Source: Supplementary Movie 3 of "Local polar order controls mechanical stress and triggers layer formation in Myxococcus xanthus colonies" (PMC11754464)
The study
The authors image thin colonies of this rod-shaped soil bacterium, which glides on surfaces and from time to time reverses direction. They measure cell orientation, velocity, polarity and force at about the scale of single cells, and ask how these relate to the colony's behaviour.

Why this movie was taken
It illustrates the polarity measurement in a cell monolayer. The strain is mglB::mVenus, carrying a fluorescent fusion to MglB, a protein that sits at the rear (lagging) pole of a moving cell, so its position gives each cell's polarity. Single panel: bright field shows the cells (grey); red dots label MglB. Whether the dots are raw fluorescence or detected positions drawn on top is not stated. Cells are on a 1.5% agarose pad with nutrient medium (CTTYE), imaged at 25 °C with a 60x objective. Frames are 15 s apart; the printed clock runs from 0.50 to 33.00 min. Scale bar 10 µm.

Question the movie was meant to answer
Can the polarity of individual cells be read out within a cell layer, and how are the polarities of neighbouring cells arranged over time?

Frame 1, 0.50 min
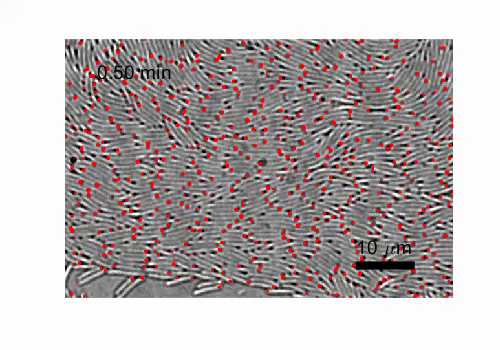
Myxococcus rods are packed side by side in a nearly confluent layer, each a potential motor with a front and a rear. From other work, the Ras-like GTPase MglA, in its GTP-bound form, gathers at the leading pole, where it promotes type IV pilus activity and assembly of the gliding machinery. MglB, its GTPase-activating partner, sits mainly at the rear and keeps active MglA low there. When Frz signalling triggers a reversal, the two proteins swap poles and the cell glides back without turning around. MglB therefore adds what body shape cannot show: an axis alone does not say which way a cell is driving.

At this moment the cells share local axes, bending smoothly from steep orientations in the upper corners to a mostly lengthwise course across the middle, as expected when crowded rods align by contact. Only along the lower margin does the layer give way to bare agar, where a few cells project from the edge. MglB marks lie at or near many cell ends, while other ends, visible as dark spots, have none, consistent with one dominant MglB pole per cell. The marks are spread throughout the layer, so aligned neighbours probably include cells facing opposite ways, but a still frame cannot show their motion or reversals.

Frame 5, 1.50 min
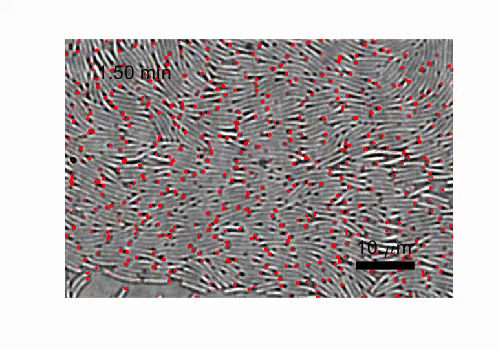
The cells are rearranging within a much steadier framework of alignment. Over one minute many rod ends and MglB marks change position, yet the steep axes in the upper corners and the mostly lengthwise course between them persist. This fits rods gliding along their neighbours' axes: crowding limits turning, while opposed neighbours could still slide past each other. At a few µm per minute, typical of this species, a cell would cover a good part of its length in this time. In the upper left, a diagonal bundle keeps meeting lengthwise cells at a sharp bend.

Along the lower margin the layer has advanced slightly and covered part of the bare agar. The rods that projected obliquely from it were not absorbed: they glide outward along their own axes, about 3 µm in a minute, and some have passed out of view. Each carries MglB on the end nearest the layer, so the marker trails, as expected of a rear pole. This is a first polarity test, in cells exposed enough to follow.

Inside the layer MglB still marks some ends and not others, but individual marks cannot be matched securely by eye across the crowd, so moved marks alone do not demonstrate reversals there.

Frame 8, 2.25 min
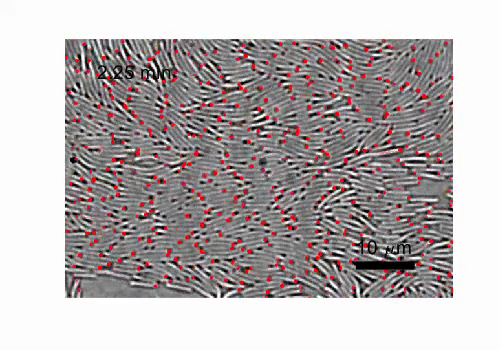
The layer is loosening in one place while staying packed elsewhere, as cells glide out of a region faster than others refill it. A small patch of bare agar, first clear at 1.75 min, has widened at the right edge. The rods around it remain largely lengthwise, so cells probably slid apart along their shared axis, drawn by their own motors or by neighbours, though the cells that left cannot be traced.

Left of this opening, rods now bend into a tight arch, where steep cells meet others sloping downward. In active nematic layers such sharp bends can arise when opposing motions buckle the alignment; that cause is a guess here. The upper-left bundle persists, displaced slightly toward the centre.

At the lower margin, cells lie along the bare edge, with little further advance. MglB still marks selected ends throughout. One rod near the new gap carries a faint trace along its body. The trace has shifted 2–3 µm since 1.25 min, so it travels with the cells and is not a fixed artefact; it may be dispersed MglB or a faint speck carried along, and this rod's polarity is uncertain.

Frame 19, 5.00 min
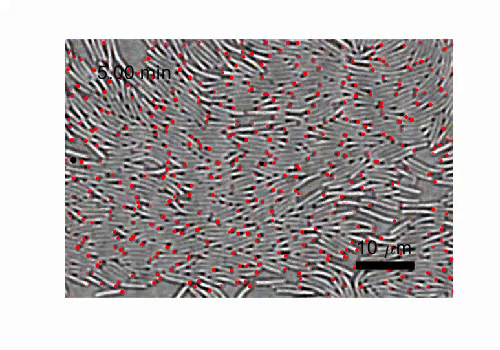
The layer's alignment is being remodelled in minutes while the cells stay a mostly packed sheet. The tight arch left of the opening had unwound by about 3.5 min, and its rods now run obliquely into the lengthwise cells, so that bend was short-lived. Tight bends can move or dissolve as motile rods slide along them, but I cannot tell which happened here. Fixed specks stay put, so the cells themselves are moving.

The upper-left bundle now curves more gradually into the central layer, with a small bare patch beside its steep rods. At the right, the opening changes shape and another appears nearby, while along the lower margin cells cover some bare agar and expose it elsewhere. Local outflow and refilling therefore seem unequal, probably because cells move along differing axes and polarities.

Beside the right opening, one well-separated rod carries MglB at its outer end. Between 3.25 and 4 min it slid about 4 µm toward the packed layer with that end trailing, as expected of a rear marker. It has since stopped with its front against the pack, MglB still behind, so polarity shows the direction of drive even when crowding probably blocks the motion.

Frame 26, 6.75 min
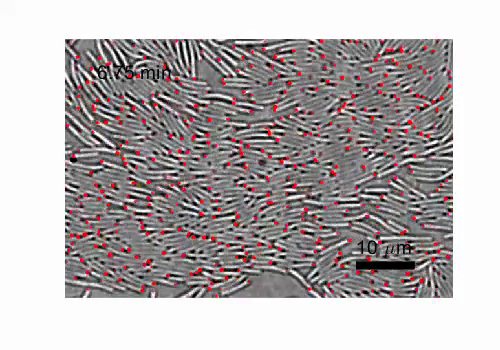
Cells are opening and closing bare spaces within about a minute, so local crowding depends on an unequal balance of arrivals and departures. At the left edge, a wedge where diagonal rods meet lengthwise cells opened wider, then was largely refilled by about 6.5 min as rods lying along the lengthwise axis occupied it. Meanwhile, the lower margin retreated: a shallow strip of agar became a domed bay, with rods lying along its rim. Cells there probably glided along the edge or into the layer, perhaps held together by neighbour contact and slime.

The upper bundle no longer bends smoothly into the centre; a bare pocket now separates its steep rods from lengthwise ones. Such mismatched axes are difficult to pack, and divergent motion could pull them apart.

At the right opening the stalled rod swaps its poles. MglB stays on its outer end until about 5.75 min, appears at both ends at 6–6.25 min, and by 6.5 min marks only the inner end. A parallel neighbour seems to switch at the same time, and both are just starting to move outward, the direction the new rear predicts. In other work, too, MglA and MglB exchange poles when a cell reverses (PMC3441718).

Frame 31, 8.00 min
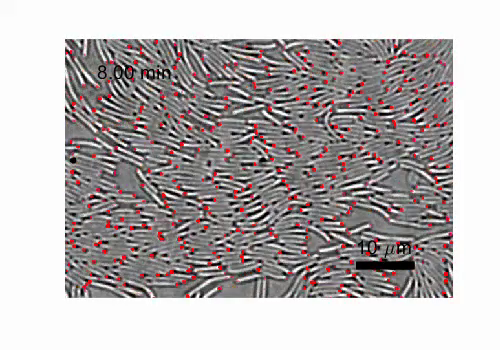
The layer is closing one mismatch in alignment while tearing open at another. Steep rods from the upper bundle now slope into the centre and fill the bare pocket beneath it, restoring a more gradual bend. Near the left edge, the wedge between diagonal and lengthwise cells has reopened. Just inward of it, a small gap that appeared by about 7 min widened sharply after 7.5 min, with steep rods lining its inner side. Lengthwise cells may have glided away while these oblique rods, unable to pack end-on against them, stayed at the border.

On the right, bare spaces have enlarged again. At the lower margin, cells have covered the upper part of the domed bay, so that retreat was temporary. Right of the upper centre, a rod curls tightly around the ends of lengthwise neighbours from about 7.75 min, showing how flexible these cells are.

The two rods that swapped poles at the right opening glided outward by about 2 µm until 7.25 min with MglB on their new trailing ends, which confirms a reversal and helps explain how a blocked cell gets free. Marks near the steep rods at the left gap cannot be assigned securely, so polarity cannot yet explain why that gap opened.

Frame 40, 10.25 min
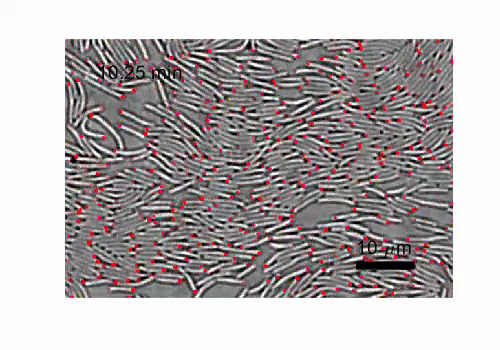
The layer repairs one tear within about a minute, then opens a larger one where the upper-left bundle thins out. By 8.5 min the steep rods beside the small left gap had been replaced by shallower ones, and by 9 min lengthwise cells had largely closed it. Either the steep rods swung round or others slid in; both weaken my suggestion that their mismatched axis would hold the border open. From about 9.5 min cells left the bundle faster than they were replaced, exposing a broad patch of agar by 10.25 min. Rods left there curve into hooks and a partial loop, probably because motile, flexible cells bend more freely once neighbours stop confining them.

Polarity is easier to read here: apparently two oblique rods on the inner rim carry MglB at the end facing the opening. If that end is the rear, they should be gliding into the packed layer, consistent with outflow widening the patch, although their motion is not yet traced. On the right, bare spaces have reshaped again, and rods now arch around an oval gap.

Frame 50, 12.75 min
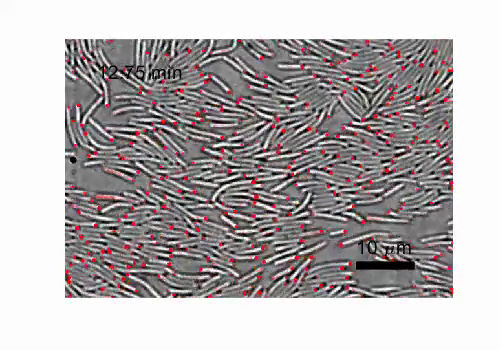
The layer is becoming looser and more patchy as rods leave some sites and fill others. They closed the lower-margin bay by about 12 min and reduced the broad upper-left opening, while new gaps widened near the left edge and beside a fan of steep rods at the top. At upper right, oblique cells now converge in a sharp V, present by about 12.25 min; opposing flows could produce it, but their polarities are not clear enough to say.

One rod bordering the upper-left opening gives a tentative polarity test. Between about 10.75 and 11.5 min it appears to slide several micrometres into the packed layer with MglB on its trailing, gap-facing end, as expected of a rear marker.

Near the new left gap, a rod with signal along its body seems to carry it inward for about two minutes. This makes a fixed artefact less likely and suggests dispersed MglB or unusually high fluorescence, so this cell's polarity is not readable.

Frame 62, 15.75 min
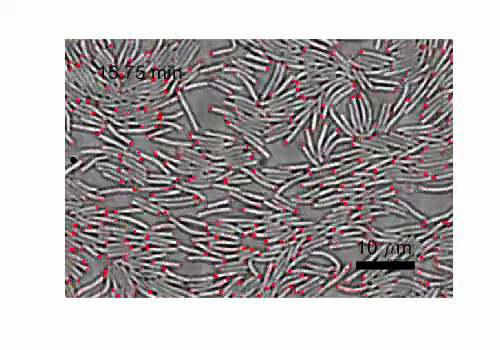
Cells have rebuilt the packed layer at upper left while steep and lengthwise groups meet more abruptly elsewhere. By about 14.25 min rods had filled most of the broad opening there, and the steep fan above it now bends smoothly into lengthwise cells. Agar was exposed instead near the upper centre, so local density again follows unequal arrivals and departures.

At upper right, the V outlasted earlier bends. From about 13.75 min its rods gathered into a steep bundle whose lower ends meet lengthwise neighbours almost at right angles; a second fan formed beside it by 15.25 min, and another near the lower left. Such meetings probably slow cells, because rods cannot slide easily across their neighbours' flanks. Just above the bundle, rods arriving from the left and right join its upper ends in a first aster, a knot whose rods point at a shared core. It is clearest at about 15.5 min and is already loosening.

A few MglB marks lie at the upper ends of the steep bundle. If these are its cells' rears, those cells are leaving the aster's core and driving into the barrier below, so a radial pattern need not mean inward drive. Other marks at the bundle's base are ambiguous, so shared polarity is unproven.

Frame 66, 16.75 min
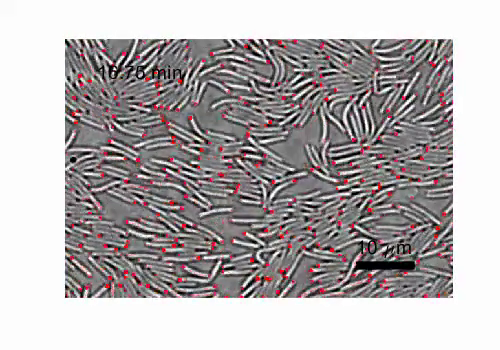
The colony keeps some abrupt boundaries between differently oriented groups while relaxing others. The steep bundle at upper right still meets lengthwise cells at its base, but the fan beside it thins as the adjoining bare area widens. MglB stays on several of the bundle's upper ends until 16.5 min, with at least one marked at 16.75 min, and these ends descend about 1.5 µm toward the base. This supports the idea that some of its cells drive into the boundary, where the bundle's rods now start to bend.

The lower-left fan largely merges into oblique rods by about 16.5 min. Across the left centre, many cells now tilt diagonally and small gaps open between their groups, so departing cells are not immediately replaced.

At the upper-centre opening, a steep rod glides about 5 µm along the gap's rim into the layer between 15.75 and 16.75 min with MglB on its trailing end. A rank of neighbouring rods on the upper-left rim all carry MglB on their gap-facing ends, so adjacent cells can share polarity.

In the central layer, one rod has barely moved since about 15.25 min while neighbours rearrange. Neither end carries a distinct mark, so it may be paused between polar states or adhering.

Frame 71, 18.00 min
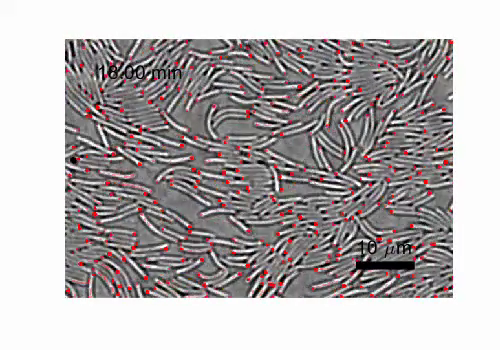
The colony reconnects some groups of rods while pulling others apart. At upper left, rods from the bundle now stream diagonally into the centre, filling much of the side gap, whereas just below them several small openings join into a diagonal strip of bare agar. Cells on its two sides probably moved apart faster than others could enter.

The steep bundle at upper right bows into a rounded swirl by 17.25–17.5 min, and its lower ends still crowd against lengthwise cells. One of its rods, with MglB at the base, backs out upward by about 3 µm between 16.75 and 17.5 min, while neighbours had been pressing down. Opposed drives against a barrier could buckle such a bundle, though force is not seen here. At lower left, rods arch again, so the fan's relaxation was temporary.

The stalled central rod still holds its place, now beside open agar, with at most a faint mark at one end. Crowding alone therefore cannot explain its stillness; a pause without clear polarity, or adhesion, is more likely.

MglB marks ends facing both ways in the central lengthwise pack, consistent with mixed polarity. Several rods, including some in the lower-left arch, carry signal along the body, so polarity readout is uneven.

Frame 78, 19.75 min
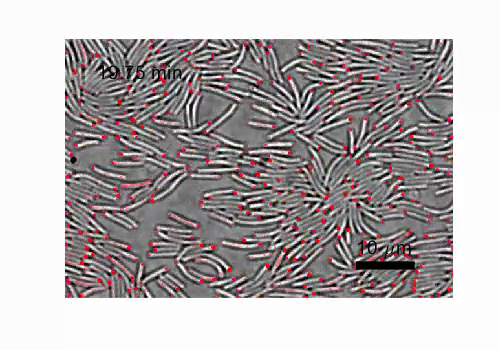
The rods are converging into a broad aster on the right. The swirl there gives way to this pattern by about 19 min, just below it, and by 19.75 min rods enter from the lengthwise pack, from steep cells above and from a fan below. A smaller one at the upper centre builds from about 18.5 min and is sharpest at 19.5 min.

Polarity suggests a cause. Rods on the pack's open left side carry MglB on their outer ends, so they should drive toward the core; some have slid about 5 µm inward since 18.25 min with MglB trailing, and the agar behind them widens. Inward-facing motors could therefore jam cells together. Not all agree: one edge rod creeps outward over the last half minute, and marks within the core remain ambiguous, so the aster is not shown to be uniformly polar. Mixed polarity overall can thus coexist with local bias.

Lengthwise cells refilled the space beside the stalled rod by 18.5 min, and it can no longer be distinguished. At lower left, less-confined rods bend into an oval loop.

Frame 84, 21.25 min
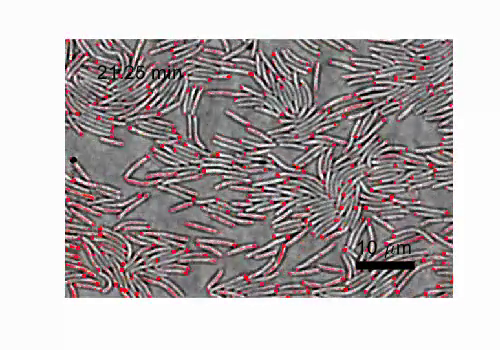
Some cells are now gliding out of the aster's left side, probably after reversing. At 19.75 min rods on this edge carried MglB on their outer ends. At 20 min the edge turns outward as those end marks fade, and by 20.25 min a leading rod carries the marker on its inner end. It can be followed out over about 6 µm by 21 min with MglB trailing. The inward bias I described was therefore short-lived, although so quick a change in touching rods cannot exclude that cells exchanged places.

The aster's core loses its radial order after about 20.5 min and its rods bend into an S-shaped swirl, perhaps because converging cells buckle and slip past one another.

At lower left the loop opens and its rods gather into a new fan. Several, including a lone rod that joins them, move inward with MglB on their outer ends. Another lone rod, with diffuse signal, creeps about 2 µm the opposite way, apparently toward its brighter end, so not every readout fits. Body signal rises in all parts of the layer between about 19.5 and 21.25 min, so a change in display contrast or pole brightness is likelier than each cell releasing MglB.

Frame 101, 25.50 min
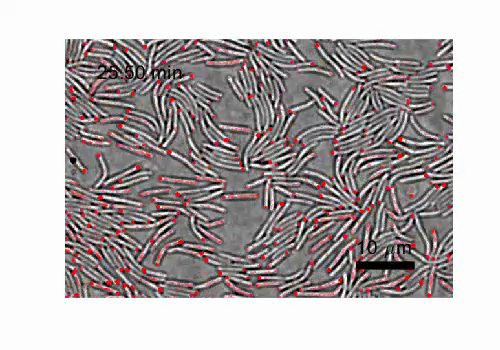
The cells rebuild radial order at the old aster site while assembling a smaller aster elsewhere. At right, rods converge again by about 22.25 min, only a minute after the swirl, now with a steep block above the core. By 23.5 min this block abuts curved lengthwise cells, and by 25.5 min rods fan in mainly from the left and above, so this site of mismatched axes outlasts any one arrangement.

The two asters differ in polarity. The new one, near the lower right corner, begins around 24.75 min and is a star by about 25.25 min, with MglB on the outer ends of several arms, including the upper and lower ones. These cells should drive inward and hold one another in place. At the older core many marks cluster near the inner ends; if they belong to the converging rods, those cells should be leaving, so radial order need not mean inward drive.

The upper-centre fan has MglB on many upper ends, and its base advances about 3 µm away from them between 22.25 and 24.25 min, as expected if its cells push that way; it then narrows into a bundle. From about 24.75 min a wide gap separates the left and right packs, so departures still outpace refilling there.

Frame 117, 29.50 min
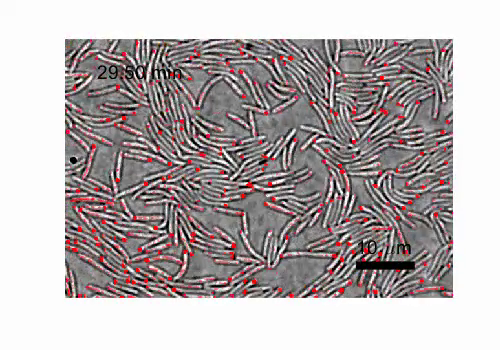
The asters prove transient even where polarity predicted jamming. The small lower-right star had lost its form by 26.25 min, so inward-facing motors did not hold it together for even a minute, correcting my suggestion that its cells would lock in place. The older core, with MglB near inner ends, thinned to a V beside an enlarging bare area by 27.5 min, as expected if cells were leaving. About 10 µm above it, rods gathered into a new convergence that twisted into a swirl by 28.75 min. Near the lower-right margin another fan of rods lasts from about 26.5 to 29 min.

On the left, steep rods streamed down and bent into lengthwise cells, refilling the central part of the gap. Just below, a fan of rods kept its apex within a few µm from 26.25 min onward; its marks lie at both ends, so one shared drive cannot explain this persistence.

At lower centre, a sparse star formed by 28.25 min and lasts; several arms carry MglB outside, predicting inward drive. Speckled body signal, common across the layer since about 21 min, remains and makes polarity harder to read; a display change could explain it as well as dispersed MglB.

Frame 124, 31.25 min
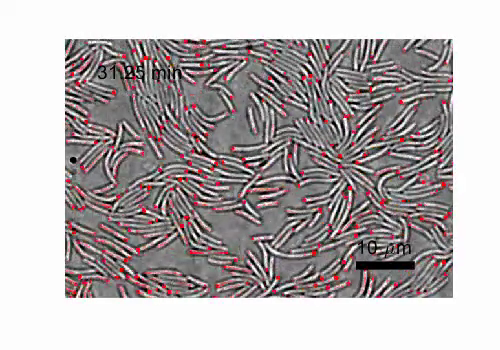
The cells turn the right-hand swirl into the movie's largest aster so far. By 30 min rods fan out from this site, and by 30.5–31.25 min they converge from above, below and both sides on one core. MglB marks lie near the core and on outer ends of some arms, so mixed drive seems likelier than uniformly inward polarity.

The lower-centre star keeps its form while its core moves roughly 4 µm toward the margin and gains rods, and the left fan's apex also drifts, by 2–3 µm. Probably neither is anchored to the agar; cells can regroup around a moving meeting point.

Below this fan, a well-exposed rod slides about 6 µm between 30 and 31.25 min with its brighter MglB end trailing throughout. Its body also carries strong signal, so a speckled cell can still have readable polarity. Nearby, departures widen the bare area as the lower-left pack thins.

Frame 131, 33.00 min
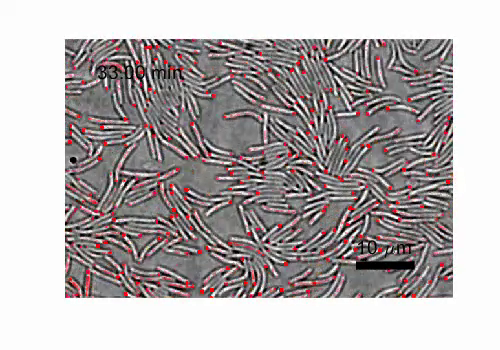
The cells dissolve both of the more persistent convergences as the movie ends. Until about 32 min the large aster on the right still gathers rods from several sides. Lengthwise cells then close the gaps on its left, and by 33 min they abut a steep block above them, leaving the radial order lopsided.

The left fan loses most of its arms by 32.5 min, and bare agar opens between it and the central pack. One rod beside this opening retreats about 2 µm between 32.5 and 33 min with MglB on its trailing, gap-facing end, again as expected of a rear marker.

The lower-centre star seen earlier gives way to one several µm farther from the margin, sharpest at 32.5 min. New rods probably built it, so the drift I described need not be one lasting structure. Its outer ends carry some MglB, but not all of them do.

Overall, polarity is readable in well-exposed cells, whereas in crowded groups it looks mixed, and any local bias is brief.

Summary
Myxococcus rods glide along their long axes, align by contact and reverse without turning; MglB marks the pole expected at the rear. The colony began as an almost confluent layer with smoothly bending alignment (0.50 min) and became a patchwork of packs and bare agar (15.75–33.00 min), with exposed agar rising from about 3–5% to 10–13% of the field. Gaps repeatedly opened and refilled within minutes, as at upper left between 10.25 and 14.25 min, so local density followed unequal arrivals and departures. Where mismatched axes met, cells formed bends, abrupt boundaries and asters: a brief one near the top edge at about 15.5 min, then larger ones from about 19 min. The broad right-hand aster buckled into an S-shaped swirl by 21.25 min, yet radial order returned there by about 22.25 min. A small aster near the lower right lost its form by 26.25 min, and the largest, clear at 30.5–31.25 min, was lopsided by 33.00 min. Contact alignment thus organised the cells locally, while continued motility with reversals probably kept undoing each arrangement.

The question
Yes, for cells whose marked end can be assigned to a body. Among the best-exposed marks followed between successive frames, 95% of 497 moves went with MglB trailing, at typically 2–3 µm/min; agreement falls to about two thirds where bodies are hard to assign. Rods followed by eye agree (0.5–2, 3.25–4, 10.75–11.5, 15.75–16.75, 20–21 and 30–31.25 min), with one diffusely labelled exception near 21 min. A pole swap was caught too: a rod stalled at the right opening showed MglB at both ends at 6–6.25 min, only at the opposite end by 6.5 min, then moved the other way. Neighbours are mostly mixed in polarity. About 60% of aligned neighbours within roughly 2.5 µm face the same way, falling to chance by about 3.5 µm, so any polar order is weak and short-ranged. Local bias is brief: the aster's left edge faced inward at 19.75 min and its leading rods faced outward soon after 20 min.

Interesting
First, radial convergences recurred within several µm of one mismatched site on the right (19.75, 22.25 and 31.25 min) with mixed apparent polarity. Geometry may therefore create asters without shared inward drive. Confidence is moderate for recurrence, low for cause. Tracking cells and polarity through many asters, in wild-type and non-reversing frz mutants, would test this.

Second, neighbours may reverse together. Two parallel rods at the right opening appeared to swap poles within the same half minute after at least one had stalled against the pack, and the aster edge turned within about 15–30 s. Blocked motion or contact might trigger reversals, but chance or, at the aster, cell exchange could look the same. Confidence is low to moderate. Imaging MglA and MglB every 1–2 s in sparsely labelled cells would separate these.

Third, body-wide signal rose in all parts of the layer at about 19.5–21.75 min while bare agar did not brighten. So general a change points to display contrast, or bleaching of the poles followed by rescaling, although MglB dispersal in stressed cells is not excluded. Confidence is low. Raw fluorescence at several light doses and densities, with a free mVenus control, would help.

